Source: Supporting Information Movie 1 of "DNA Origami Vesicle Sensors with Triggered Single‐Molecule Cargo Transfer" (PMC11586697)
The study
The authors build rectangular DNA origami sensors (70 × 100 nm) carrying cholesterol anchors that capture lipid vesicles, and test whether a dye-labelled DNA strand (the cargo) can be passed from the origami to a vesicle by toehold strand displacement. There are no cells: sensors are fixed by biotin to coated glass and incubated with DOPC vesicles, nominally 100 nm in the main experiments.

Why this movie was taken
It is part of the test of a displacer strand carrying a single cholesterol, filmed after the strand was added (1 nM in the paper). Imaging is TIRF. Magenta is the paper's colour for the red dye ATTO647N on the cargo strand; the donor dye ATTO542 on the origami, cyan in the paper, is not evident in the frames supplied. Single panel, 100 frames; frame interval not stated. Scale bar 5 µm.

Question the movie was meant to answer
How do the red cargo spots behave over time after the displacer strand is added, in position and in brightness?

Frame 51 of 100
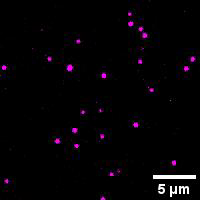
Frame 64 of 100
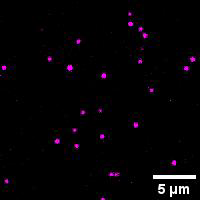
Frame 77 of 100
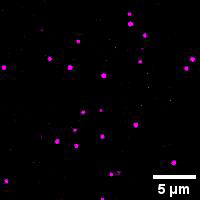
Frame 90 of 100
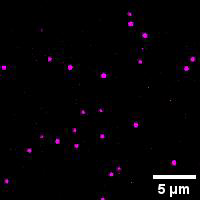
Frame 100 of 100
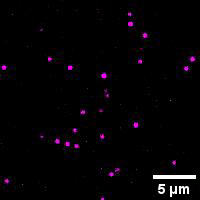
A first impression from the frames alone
A new cargo signal appears, stops, leaves and travels on: run-pause-run motion at the surface. Seen: no spot was there before about 80. The signal shifts between 83 and 85, rests as one compact spot to 90, leaves by 92, and signals then lie among and beyond the central pair at 94-100. Estimated from the sheets, the jump from 91 to 94 is about 8 µm, but later moves are only about 1-2 µm per three frames. Inference: one carrier would need two transport modes, a fast excursion through solution and slow surface-hindered motion. Otherwise the resting object and the travelling one are different carriers, which weakens the single-carrier path in the notes. The later moves (94, 97, 100) all run the same way, so weak flow is possible. A vesicle carrying cargo between sensors would be new behaviour for this assay.

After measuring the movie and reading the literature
One cargo spot lands, rests, jumps, moves on
In one event, a glowing DNA cargo spot arrives, sits still for about eight frames and disappears, and within two frames a spot of similar brightness appears about 8 micrometres away and moves on; it is probably the same object, but whether that is a free DNA molecule or a lipid vesicle could not be tested.

One event in one of two movies carries this finding, and the tests that would identify the carrier (frame times, vesicle dye, donor, a no-vesicle movie) cannot be run here.

What is seen: a red cargo spot appears at lower left in frame 80, shifts for four frames, then holds still in frames 84-91 about as firmly as a fixed neighbour. It dims in frame 91, shows no distinct spot in frame 92, and in frame 93 signal appears about 7.8 µm away beside the central pair. That signal advances 3.3 µm net by frame 100, often split into patches. The first reader's observation is right, and the gap is one frame rather than three.

Is it one carrier? Probably, about 75%. The two signals never coexist and the timing is tight. Of 29 departure calls in both movies, one was followed within two frames by an arrival elsewhere, and that was an earlier step of this same track. Against this, the jump itself was not scored by that detector, brightness is shared by 12 of 29 departing levels, and a chance arrival is roughly a 6-15% event.

What is it? The evidence divides. At the paper's 100 ms exposures a free 100 nm vesicle would almost never diffuse so far in the gap, while a short cholesterol-DNA duplex would do so easily. But the movie interval is unstated. Total light stays raised in frame 92 (2.9 SD above control), hinting at an object near the surface, and slow surface motion does not suit a lone strand: without vesicles few red spots last (Figure S8). The jump and later motion also point the same way (35° and 39°) along an unusually straight path, so flow is possible, though earlier moves differ and one loosely held neighbour does not shift. I put free cargo at 40%, a vesicle or lipid particle at 35% and two carriers at 20%. The reader's two-mode vesicle account is thus neither shown nor excluded.

The other movie shows no full track, a weak absence because it is crowded and its label is uncertain.

The paper already reports motion of single-cholesterol cargo and proposes relocation between vesicles, citing Movie 1, without tracks. Jumps through solution between surface landings are established for membrane proteins (PMC4671060). What remains is one possible further example in a new assay. Time-stamped raw frames, a vesicle dye and the no-vesicle control filmed as a movie would settle it.

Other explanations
1. VESICLE OR OTHER LIPID PARTICLE CARRYING CARGO (about 35%). For: the paper says free vesicles adhere to the surface; slow surface motion and the diffuse light in frame 92 fit; P rises to 0.03-0.32 if the flight lasted 1-3 s. Against: too slow at the paper's exposure without flow. Untested: vesicle dye, interval.

2. TWO CARRIERS (about 20%): the resting dye bleaches or leaves, another lands. For: no distinct link in frame 92; many spots share this brightness; a chance arrival is roughly 6-15%. Against: timing, and no such handover among the other scored departures.

3. FLOW, as a modifier of 1 or 2 or the main claim (not excluded for frames 91-100). For: jump 35° and later motion 39°; straightness 0.87, reached by 0.3% of simulated 7-step random walks, tested after seeing the track. Against: earlier moves at -99° and 121°; mean position of the one loosely held neighbour is unchanged, (113.5,173.4) in frames 81-90 and (113.6,173.4) in 91-100, though that spot may be too confined to report weak flow. Flow would also weaken the diffusion argument against a vesicle.

4. BLINKING OF FIXED DYES (under 3%). For: (41,136) and (67,144) go dark and return. Against: a series of new shifting positions.

5. DRIFT, SPLICE OR COMPRESSION (under 2%). Against: no drift or duplicates. Compression may shape the split patches.

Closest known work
Nearest, opened: PMC4671060, C2 domains tracked singly on supported bilayers. Same: molecules leave, travel through the bulk and re-land, giving long jumps between slower surface motion; it also cites immobilisation alternating with bulk flights at solid surfaces. Differs: protein, continuous bilayer, measured statistics. Left as new: one possible example with displaced cargo in this origami-vesicle assay, with carrier unidentified.

PMC11586697 (source, opened): same assay and general cargo motion; no description of this track.

PMC8517973 (opened): vesicles held by cholesterol-DNA tethers moving on a bilayer under applied flow in TIRF. Same: surface-bound moving vesicles. Differs: dyed vesicles, fluid bilayer; no pause-and-jump in the passages read.

PMC8193631 (not opened; abstract opening only): cholesterol-DNA duplexes binding membranes. Other search hits were seen only as titles and openings; none described this event.

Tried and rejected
Drift, duplicates and clipping as causes: rejected. A distinct flight path in frame 92: not claimed, as the patch is within control noise, though total light is raised. A fixed spot as the source at frame 80: no matching step seen. The spot back at (67,144) in frame 98 as the same carrier: rejected, both present in 98-100. Brightness match as strong proof of identity: rejected, because the range is common. A repeat in s003: none found. The transient detector recovers the known track in the main movie but misses stable arrivals such as those near frames 38 and 75 in s003; the step detector scores the frame 83-84 step but not the 91-93 jump, and in s003 it finds the arrivals near frames 39 and 95 but not the one at 75. The absence in s003 is therefore weak.

